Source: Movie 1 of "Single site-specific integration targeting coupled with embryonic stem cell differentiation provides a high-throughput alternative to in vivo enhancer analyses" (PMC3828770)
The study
The authors place DNA enhancers in front of a minimal promoter (Hsp68) and the yellow fluorescent reporter Venus, insert a single copy at the Hprt locus of mouse embryonic stem (ES) cells, and follow the reporter as the cells differentiate in embryoid bodies (EBs).

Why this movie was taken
It belongs to the cardiac enhancer test and shows a control. Movie 1 is an EB from the parental HM-1 ES cells, with no reporter; Movie 2 would be Hsp68/Venus, a reporter with no enhancer. EBs were made in hanging drops, plated singly at day 7 and filmed live at day 14; the one filmed was chosen as representative of spontaneously beating EBs. Left: bright field. Right: fluorescence in the Venus (YFP) channel, shown green. Frame interval, duration and scale are not given.

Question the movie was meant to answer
What movement is seen in the bright-field panel, and what signal, if any, is seen in the fluorescence panel over the same time?

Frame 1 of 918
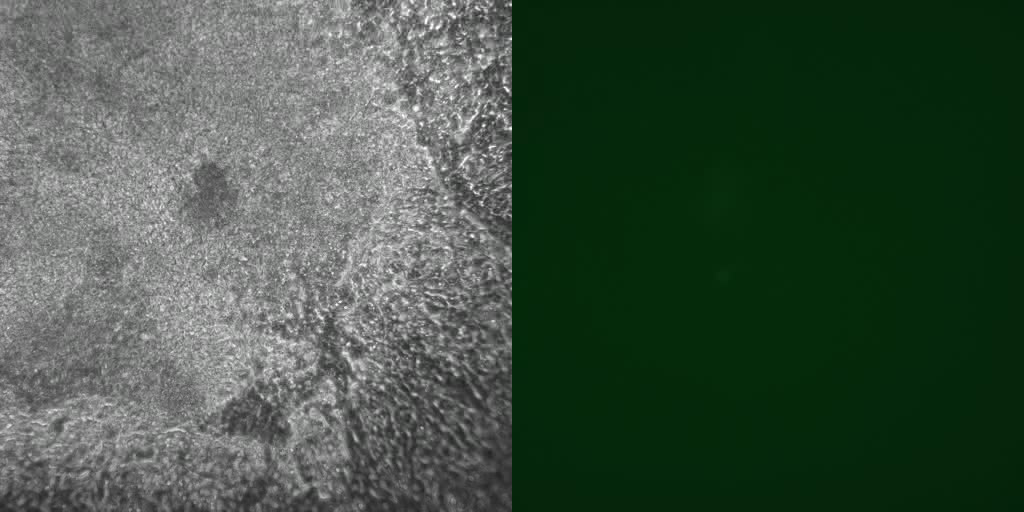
The embryoid body (EB) is a mixed tissue that mouse ES cells built for themselves, first as a hanging-drop aggregate and then, after plating at day 7, as a spreading outgrowth. By day 14 such EBs usually contain derivatives of all three germ layers, including immature cardiomyocytes. These cells fire spontaneously; each action potential lets in calcium, sarcomeres shorten, and gap junctions pass the excitation on, so a patch contracts together and tugs on non-muscle neighbours.

The experiment asks whether beating tissue gives any Venus-channel signal without an enhancer. Parental HM-1 cells have no Venus gene, so any light would be autofluorescence or background; enhancerless Hsp68/Venus cells would instead reveal leakiness of the minimal promoter.

Here the culture is already dense and heterogeneous: a fine-grained, closely packed sheet meets coarser tissue whose elongated, refractile cells run roughly parallel, with compact dark clumps probably marking thicker cell piles. Alignment alone cannot identify muscle, since fibroblast-like cells also align, and one frame cannot show beating. The Venus channel holds only a dim, nearly uniform background with two very faint smudges, one coinciding with a dark clump in the sheet. Autofluorescence from dense or dying cells is the likeliest source, and no distinct Venus-positive population is evident.

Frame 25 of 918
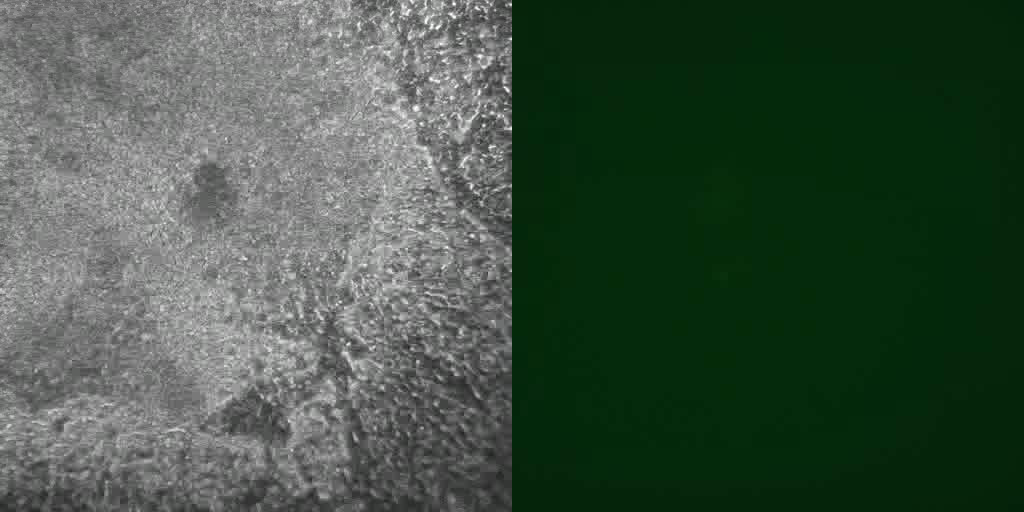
The EB beats in this interval. In two strong contractions, around frames 7–9 and 22–24, the strip of fine-grained sheet beside the coarse tissue shortens: its far end moves toward the tissue junction while the ridge crossing and nearby sheet move the opposite way, each by about 0.3% of the field width. A weaker pull comes between them, and the tissue recoils fully after each. So brief a shared pull and recoil fits a patch of cardiomyocytes firing together. Mouse ES-derived cardiomyocytes express the connexins that form gap junctions, and a funny current contributes to their spontaneous beating (PMC4575154).

The coarse aligned cells beyond the crossing stay almost still, so they are either not muscle or held firmly. By frame 25 the strip has relaxed, as expected while calcium is cleared and the membrane drifts toward the next action potential.

The Venus channel stays at background. The two faint smudges soften slightly at the end as fine detail is lost in both panels, which points to compression rather than fading fluorescence. No reporter activation accompanies the beats.

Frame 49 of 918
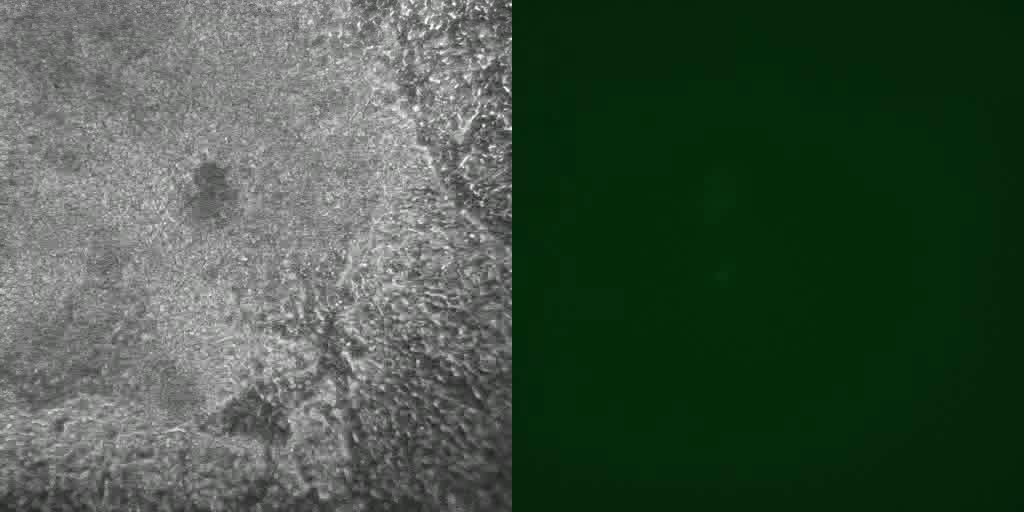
The EB keeps beating, and its parts do not reach their extremes together. In the image around frames 31–33 the sheet, with its dark clump, is pulled toward the far end of the strip while the junction clump hardly moves. In the one around frames 46–48 the pull is stronger: the far end is drawn toward the tissue junction, and the ridge crossing and junction clump are drawn up toward the sheet. Excitation passing from cell to cell would activate parts of the strip at slightly different times, but uneven relaxation could look similar, and the recorded images are too sparse to give the order. By frame 49 the strip is relaxed again.

In the Venus channel, the two faint smudges become slightly clearer at their old positions just as fine detail changes in both panels. Compression therefore hid them before, rather than cells losing and regaining Venus. The larger smudge overlies the sheet's dark clump, where piled cells probably put more autofluorescent material, such as flavins or debris from dying cells, into the light path. No distinct group of Venus-positive cells appears in the beating tissue.

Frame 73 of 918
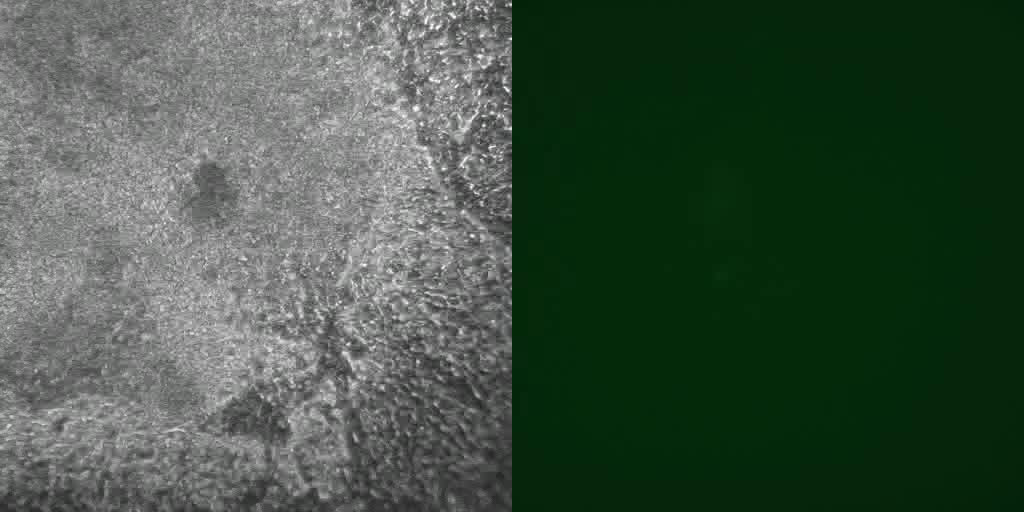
The EB contracts three more times here, around frames 55–57, 61–63 and 70–72, and is relaxed at frame 73. The first pull is slight; in the other two the ridge crossing and the sheet beside it move toward the far end of the strip while the far end moves toward them. These differences probably come from catching each contraction at a different moment, because every one is over before the next recorded image. Muscle that shortens and relaxes so briefly spends most of its time at rest, which is why widely spaced frames can look motionless. The coarse aligned tissue still does not follow.

The Venus channel stays at background. The two faint smudges keep their places, with only slight changes as fine detail shifts in both panels, so compression again explains them. Biology fits poorly: unmodified YFP-type proteins typically last many hours in mammalian cells, so a real Venus pool should not dim and recover within what is probably a short recording. Weak autofluorescence remains the likeliest source, though stable low-level leakage would look similar.

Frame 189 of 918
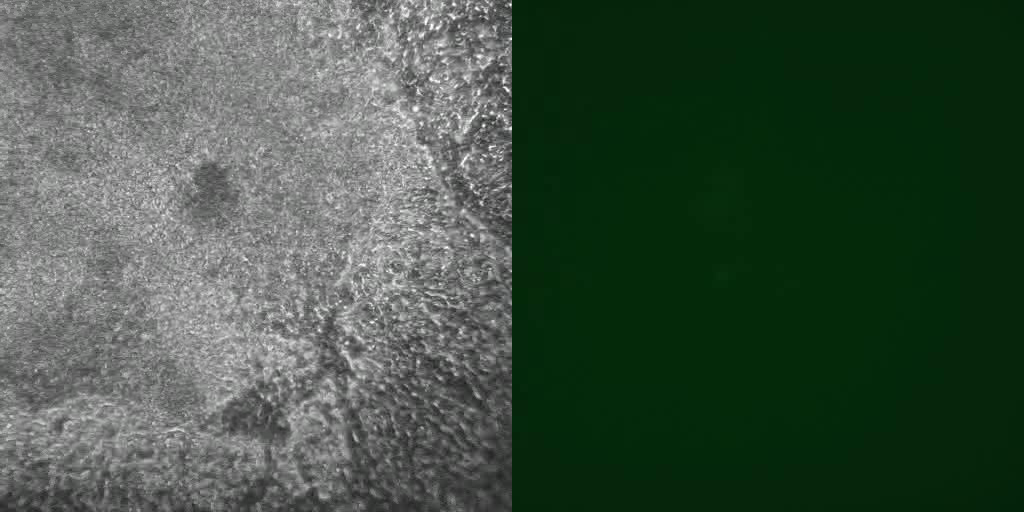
The EB beats throughout this stretch and is caught contracted at its end. Fourteen recorded images show the sheet strip displaced, each followed by recoil. At frame 189 the ridge crossing and its bright edge are drawn toward the sheet, and the far end of the strip is drawn toward the junction. The clump in the fine-grained sheet is tugged too, by a smaller amount, so the contraction spreads well beyond the junction. The left of the sheet and the coarse aligned cells stay almost still, which places the working cardiomyocytes in or under the strip along the border. Slow crawling or remodelling would not reverse within one recorded image, and tissue positions at rest do not drift.

The Venus channel shows no matching change. The whole strip, junction included, stays at background, and the two old smudges remain faint and in place. Muscle contracts here without detectable Venus signal, as expected without a cardiac enhancer.

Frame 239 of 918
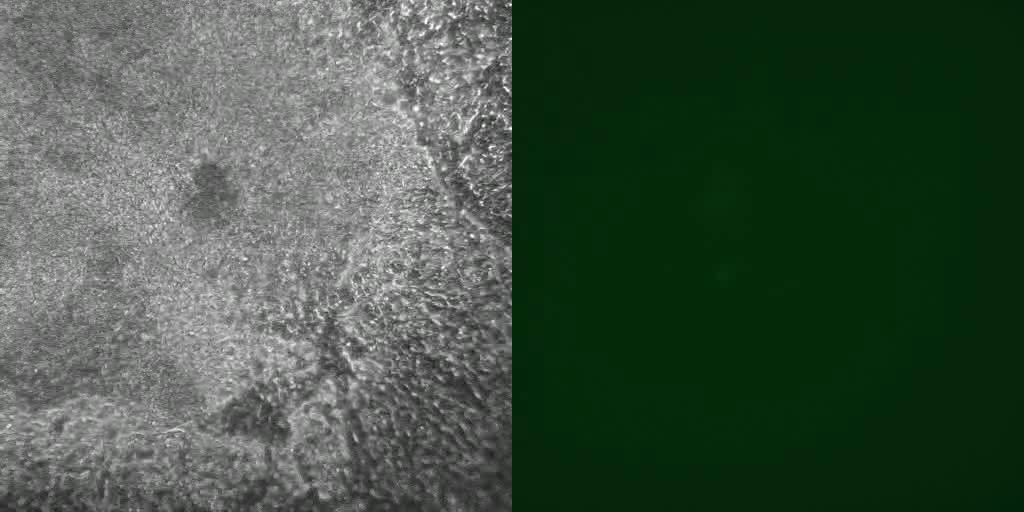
The EB continues to beat: six more contractions are caught here, and the strongest, around frames 226–228 and 235–237, move the ridge crossing and the far end of the strip toward each other. By frame 239 the tissue has recoiled to its resting place. The contractions keep a rhythm: displaced images are separated by two or three recorded images, as regular twitches caught at shifting phases would be. Steady pacemaking by one dominant group of cells, with gap junctions entraining the rest, is the usual way ES-derived cardiac patches keep such a beat. The true rate cannot be read, because the images are sparse and their real interval is unknown.

The Venus channel stays at background. The smaller smudge keeps its place without spreading, and no other cells light up while the tissue works. This fits autofluorescence better than new reporter expression, though constant weak promoter leakage remains possible if this is Movie 2.

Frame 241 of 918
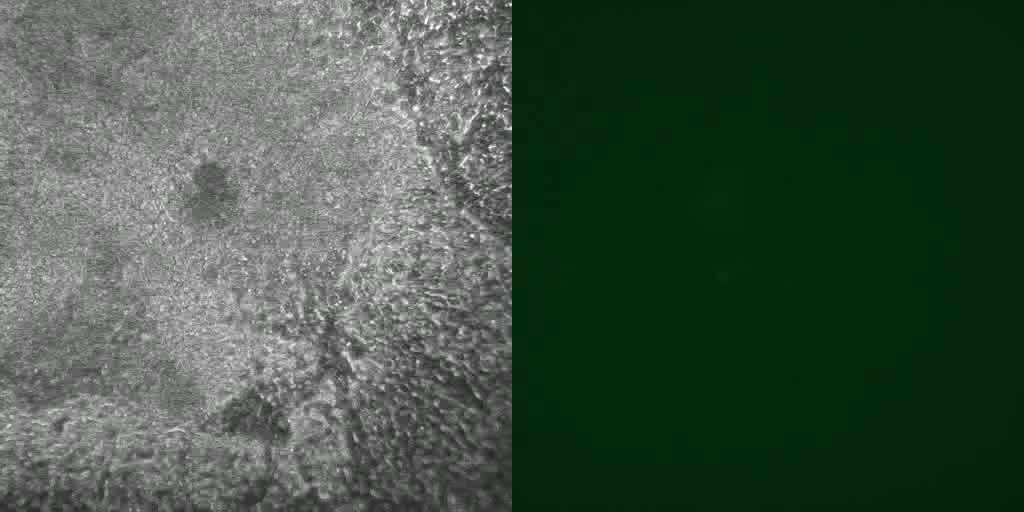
The EB is caught at rest across these neighbouring frames. The ridge crossing, the junction clump and the fine-grained sheet hold their relaxed positions, with only a change in crispness. Having recoiled from the contraction just before frame 239, the muscle is in its pause between beats, when calcium has been pumped back into stores or out of the cell and the membrane is drifting toward the next action potential. The pause reveals the passive state of the tissue: it comes back to the same shape, so the surrounding cells and matrix act as an elastic spring.

The Venus channel also stays at background. The small smudge holds its place, and the patchy changes around it are blocky and follow no cell outlines, so they come from compression. Newly made Venus must also fold and mature its chromophore, typically over minutes, so reporter activation would not be expected to appear in so brief a step. Autofluorescence remains the simplest reading.

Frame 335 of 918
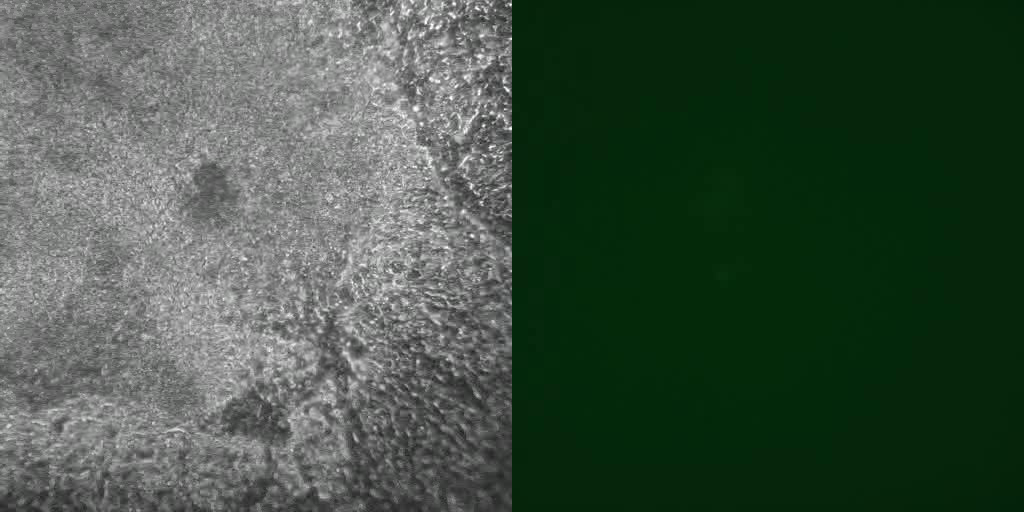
The EB keeps beating, with ten more contractions caught before it relaxes again at frame 335. They include strong ones, around frames 259 and 298, that draw the far end of the strip and the ridge crossing toward each other, and partial ones, around frame 268, in which the sheet and its dark clump are pulled toward the far end. The last, around frames 331–333, has recoiled by frame 335. Each form recurs, as expected if one stereotyped contraction is being caught at different moments. The coarse aligned cells beyond the crossing remain nearly still and probably serve as a stiff anchor against which the muscle pulls.

The Venus channel stays at background. The small smudge holds its place without spreading, and the moving strip does not light up. An enhancerless Hsp68 promoter would be expected to recruit little transcription machinery, whereas HM-1 cells carry no reporter at all. Beating tissue without Venus-positive cells therefore fits either control, and weak autofluorescence remains the simplest source.

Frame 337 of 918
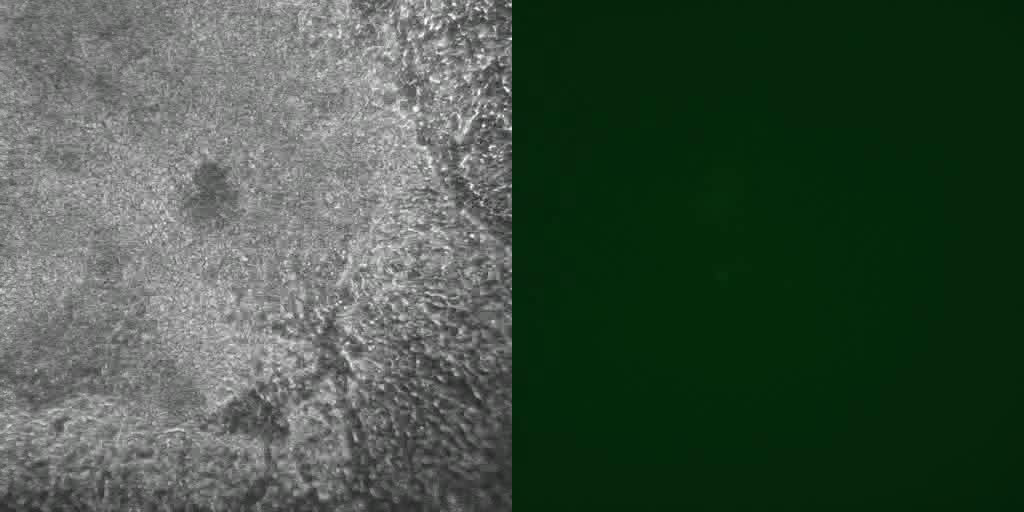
The EB starts a contraction in this step. The strip is relaxed at frame 335; at frame 337 its far end has moved strongly toward the tissue junction, and the ridge crossing and junction clump have moved toward the sheet, while the sheet's dark clump shifts only slightly. Such fast, shared movement is what coupled cardiomyocytes produce as calcium enters, cross-bridges form and attached neighbours are dragged along. Crawling cells could not move so much tissue within one recorded image. The panel turns blocky in the same step, which alters fine texture, but compression would not shift separate parts of the tissue in opposite, consistent directions.

The Venus channel shows nothing matching in the contracting strip. The small smudge keeps its place, so the muscle works without detectable reporter signal.

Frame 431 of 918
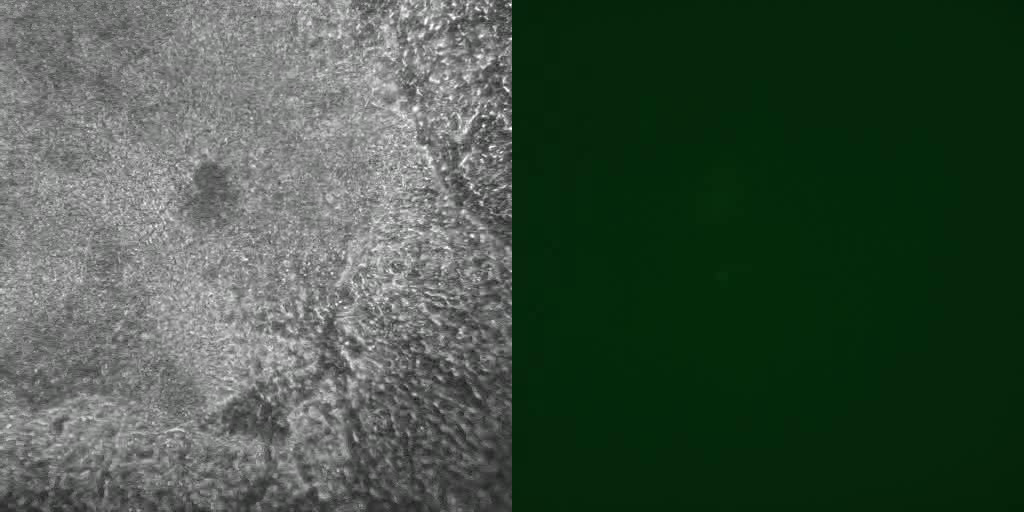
The EB beats on through this stretch. After the contraction seen at frame 337 relaxes, eleven more are caught, and the movie samples the last of them at frame 431 with the strip shortened: the ridge crossing and junction clump are drawn toward the sheet and the far end toward the junction. Between contractions every part returns to its resting place, so the muscle is neither drifting into sustained contraction nor tearing free of its neighbours. Displaced images still alternate with resting ones, as brief twitches with a longer relaxed phase would give.

The Venus channel stays at background, with both faint smudges in place and no new cells lighting up. The glow across the middle of the field has become slightly dimmer than at the start, probably as autofluorescent molecules in cells or medium bleach. Nearly halfway through the movie the beating tissue has gained no reporter signal, though constant slight Hsp68 leakage cannot be excluded.

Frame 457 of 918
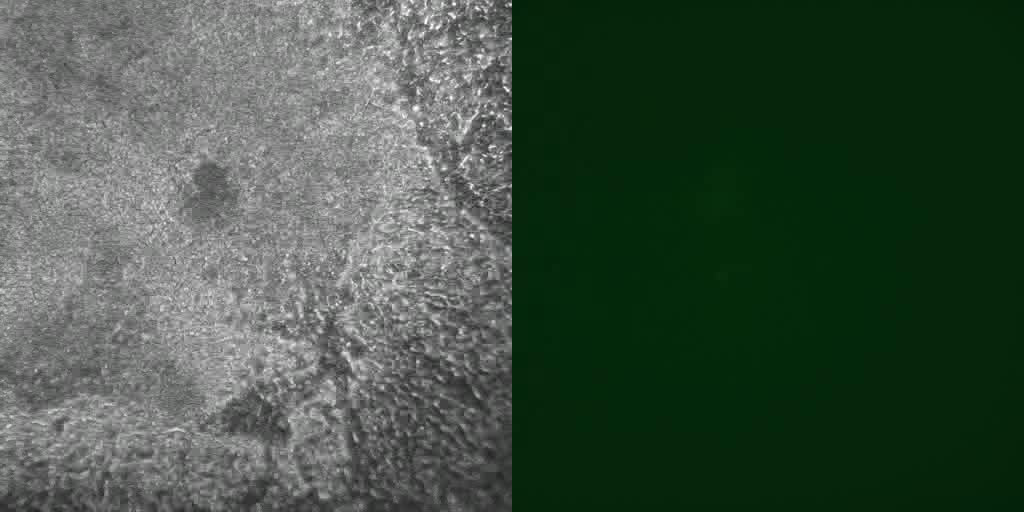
The EB relaxes from the contraction caught at frame 431, then contracts twice more, around frames 439–441 and 454–456, and is at rest at frame 457. In the weaker first one the sheet moves toward the far end of the strip; in the stronger second one the ridge crossing, junction clump and lower sheet move toward the far end while the far end comes to meet them. The changing look of the ridge crossing is therefore real movement by muscle, and it involves the whole strip rather than a few isolated cells. The coarse aligned cells do not follow.

The Venus channel stays at background: the larger smudge still overlies the sheet's dark clump, and the smaller one is barely visible as the general glow dims a little further. No cells switch on detectable reporter, so weak autofluorescence remains the simplest source.

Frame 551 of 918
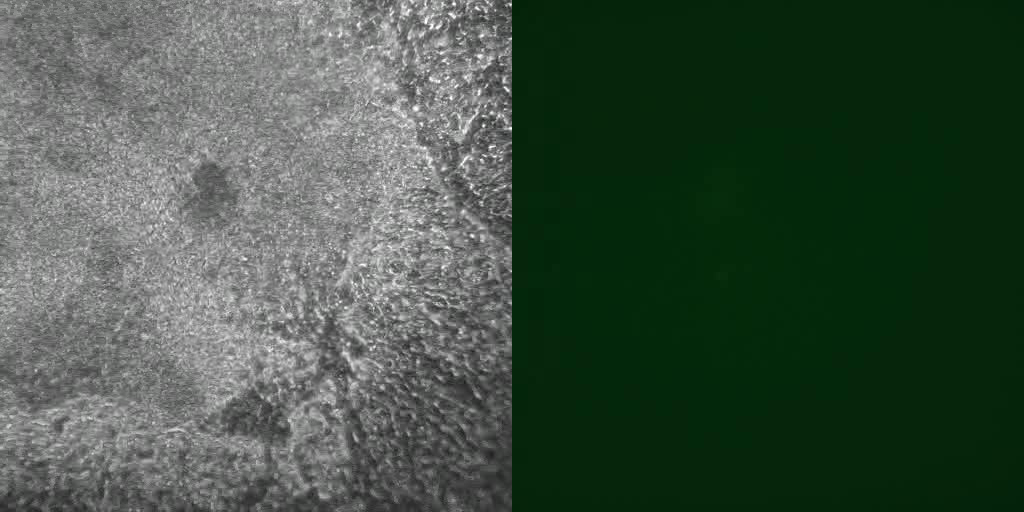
The EB contracts ten more times here and is relaxed at frame 551. Strong contractions, such as those around frames 469 and 523, again bring the far end of the strip and the tissue junction toward each other; weaker images catch the pull building or fading. The sheet's dark clump is carried along slightly and then returns, so it is attached to the working tissue. Between beats the tissue shows no slow drift: the border between sheet and aligned cells has neither advanced nor retracted since the start. That fits a dense, well-anchored outgrowth filmed over a short time while its muscle beats regularly.

The Venus channel stays at background, with the larger smudge still over the sheet's clump and the smaller one barely visible. No cell population gains signal, so there is still no sign of reporter activation in the moving tissue.

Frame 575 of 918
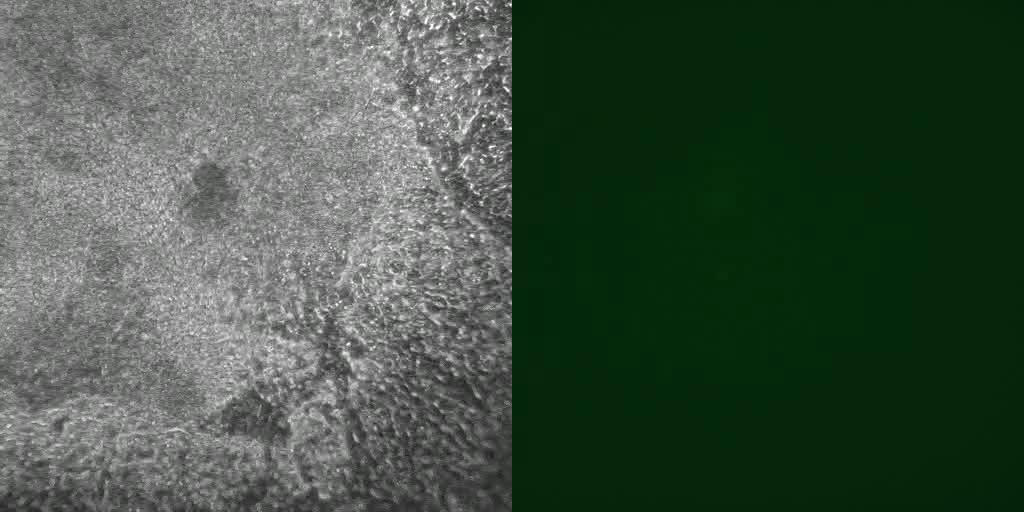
The EB contracts three times in this short stretch, around frames 553–555, 562–564 and 571–573, and is relaxed at frame 575. In the first the far end of the strip is pulled toward the tissue junction; in the next two the sheet is pulled toward the far end. Neighbouring cells move in a shared direction each time, as electrically coupled muscle should, and the close spacing shows that the rhythm continues without a long pause. The left of the sheet and the coarse aligned cells stay nearly still.

The Venus channel stays at background. The larger smudge remains over the sheet's clump and the smaller one is barely visible, so the beating cells have switched on no detectable reporter and weak autofluorescence still explains the faint light.

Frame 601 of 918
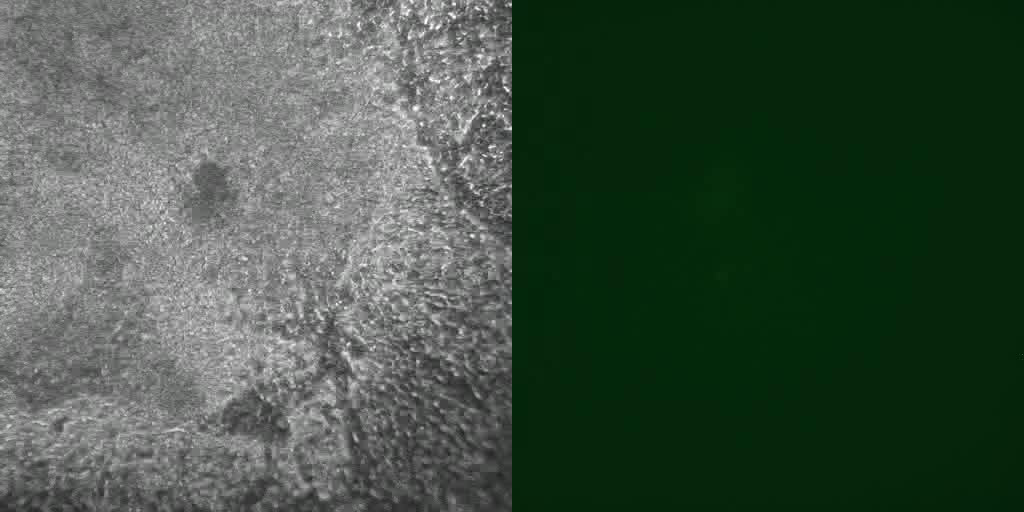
The EB contracts three more times, evenly spaced around frames 577–579, 586–588 and 595–597, and has almost fully relaxed by frame 601. The middle one is the strongest: the ridge crossing and lower sheet are drawn toward the far end of the strip as the far end is drawn toward them. The even spacing suggests stable pacemaking, though sparse images could hide additional beats. The junction clump moves much less than the crossing, so either it holds little muscle itself or it is firmly attached underneath. Loss of fine detail in the sheet's clump at the end is compression rather than remodelling.

The Venus channel stays at background, with both smudges faint and in place. No cells turn on detectable reporter, so the faint light still fits autofluorescence.

